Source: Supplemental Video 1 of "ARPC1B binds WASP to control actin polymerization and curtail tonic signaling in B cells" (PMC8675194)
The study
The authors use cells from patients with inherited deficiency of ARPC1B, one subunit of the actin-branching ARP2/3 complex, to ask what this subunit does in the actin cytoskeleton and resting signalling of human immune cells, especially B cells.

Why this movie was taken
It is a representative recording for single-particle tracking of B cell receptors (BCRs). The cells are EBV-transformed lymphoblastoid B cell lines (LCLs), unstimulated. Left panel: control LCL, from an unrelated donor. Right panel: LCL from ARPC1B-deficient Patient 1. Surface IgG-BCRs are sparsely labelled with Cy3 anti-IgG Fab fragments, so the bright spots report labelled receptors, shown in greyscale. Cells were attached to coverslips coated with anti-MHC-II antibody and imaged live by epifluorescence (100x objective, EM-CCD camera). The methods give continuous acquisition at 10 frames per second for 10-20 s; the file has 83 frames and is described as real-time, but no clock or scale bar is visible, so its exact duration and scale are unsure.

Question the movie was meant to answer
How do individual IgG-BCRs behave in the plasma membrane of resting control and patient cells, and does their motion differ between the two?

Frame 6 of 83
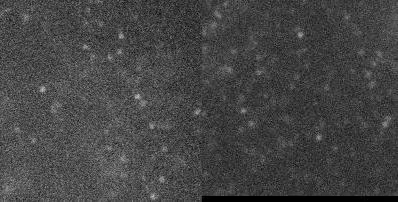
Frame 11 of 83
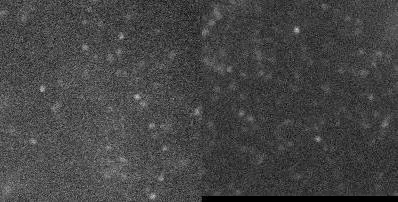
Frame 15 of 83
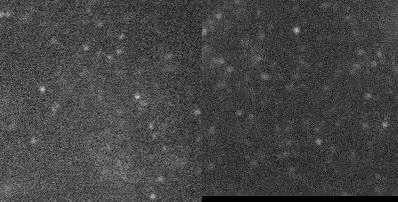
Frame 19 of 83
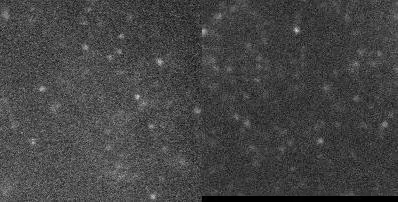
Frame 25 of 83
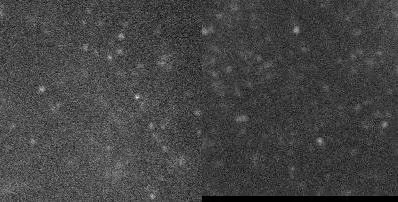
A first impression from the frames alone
A wandering patient BCR stops on a faint resident and the joint spot stays almost rigid to the end. Frames: a bright receptor jitters and drifts over the first frames, reaches a faint fixed spot by about frame 8, and the compact joint spot then stays put and bright for about 75 frames. Its brightness is near the sum of the two. Inference: a mobile receptor was captured at an occupied site, such as a shared corral, a common tether or a small BCR assembly, without antigen and without ARPC1B. A resident that is label stuck to glass would not easily explain why a mobile membrane receptor should stop there too.

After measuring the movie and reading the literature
A moving B-cell receptor stops beside another
In one resting B cell lacking the actin-branching subunit ARPC1B, one bright labelled receptor wandered for seven frames, reached a faint labelled spot and then stayed there, almost motionless, for the rest of the movie.

Resting B cells partly pen in their antigen receptors (BCRs) with cortical actin. The source paper reports freer diffusion without ARPC1B and, for IgM in primary cells, more merging and splitting. Here one receptor does the opposite: it stops. This is one event in one cell of one movie. The controls that would identify the cause, stuck labels and a second colour, are absent, and the other two movies are calcium recordings.

The observation holds. In frames 1-7 a bright IgG-BCR label wanders in steps of about 1.4-2.2 pixels while a separate faint spot sits nearby. In frame 8 it reaches the faint spot, settles over about four frames and stays until frame 83, with mobility at least 38-fold lower. The light adds up: 2453 plus about 867 before, 3248 after. The joint spot is slightly stretched along the expected axis, though some dimmer single spots are stretched nearly as much. Both labels were therefore probably present at first. After about frame 40 the resident's share may have dimmed.

The spot is not exceptionally rigid. It has the smallest scatter because it is brightest; judged against its own noise, 9 of 13 other bright sites, all in the control, are stiller. A weak arrest also occurs in the control, and lasting brightness gains appear in both panels (6 of 40 and 4 of 42 sites). Nothing here is shown to depend on ARPC1B.

I favour capture at an occupied anchoring site (about 55%). A random stopping point falls within 1.7 pixels of a visible spot 0.8% of the time. But passing a neighbour is common, 18% of simulated runs, and the event was picked afterwards. Sticking to the coverslip coat is a serious rival; related work explicitly removes stuck particles. A sticky patch could hold both labels, so the first reader's dismissal of glass is too strong. Binding between the receptors is untested.

Another pair in the same cell coalesces, is compact in frames 39-45 and separates by frame 57: the reversible kind of merging the paper discusses.

The paper describes no arrest. BCRs switching between fast and slow states, and fast receptors joining slow clusters in activated cells, are already in print. What is left is one clear, visible example in an unstimulated cell, of modest interest.

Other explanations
1. ARREST ON THE COVERSLIP OR ITS COAT (about 28%). FOR: scatter near stuck-particle level; related work with the same kind of label and coat removes particles stuck to cell or coverslip (up to 2% of tracks). Rat M5/114 on the glass could bind cross-reacting label (inference). AGAINST: it moved like a membrane receptor first and stopped beside an existing label. The first reader's argument is weak here, because a sticky patch could hold both. Not tested.

2. CHANCE: anchored independently close to the resident (about 14%). FOR: finite density, one event chosen afterwards, an arrest also seen in control. AGAINST: 0.8-1.8% for a random stop position.

3. RESIDENT REPLACED OR REFOCUSED, or bright spot bleached while resident brightened (about 3%). AGAINST: continuous path into the site, brightness equal to the sum, no bright spot left nearby; several bright static spots keep steady brightness.

4. Splicing, repeated frames or compression freezing (<1%). AGAINST: frame differences 16.0-16.6 throughout and noise persists around the spot.

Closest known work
NEAREST: PMC6978525 (opened, passages read). Single-molecule BCR states; the slowest are clustered, and the authors suggest fast particles meet a cluster, are incorporated and become slow. Same idea; differs in an activating bilayer and population analysis. Arp2/3 inhibition there reduced mobility.

PMC5595841 (opened, passages read): Fab-Cy3 BCR tracks switch between fast and slow states on anti-MHC-II, possibly by binding a comparatively immobile partner; stuck particles filtered out. Differs: no visible second receptor linked to the switch.

PMC4327415 (opened, passages read): BCR-BCR collisions by merge-split analysis; confinement zones 120-160 nm. Differs: tracks coalesce, then separate.

PMC6098130 (opened, passages read): galectin-9 merges IgM-BCR nanoclusters and immobilises IgM. A candidate anchor; population data.

PMC8675194, source (opened): merging increases without ARPC1B.

PMC4648588 (abstract in search only): EGFR alternates free, confined and immobile states and aggregates in clathrin-coated pits when immobile, without needing ligand.

LEFT AS NEW: one directly visible example, in an unstimulated ARPC1B-deficient cell, of a mobile IgG-BCR stopping beside an already labelled site.

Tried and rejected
Withdrawn from the first draft: that the joint spot is more rigid than other bright spots. A brightness-matched noise test shows 9 of 13 others, all control, closer to their noise.

Rejected: bleach-and-swap or focus change; sharpening on stopping as sole cause of the gain; file freezing; field drift (no common shift). Inconclusive: bleaching steps; resident presence after frame 40; encounter count (blind to this event); Fig 3G match. Searches found related population results only.

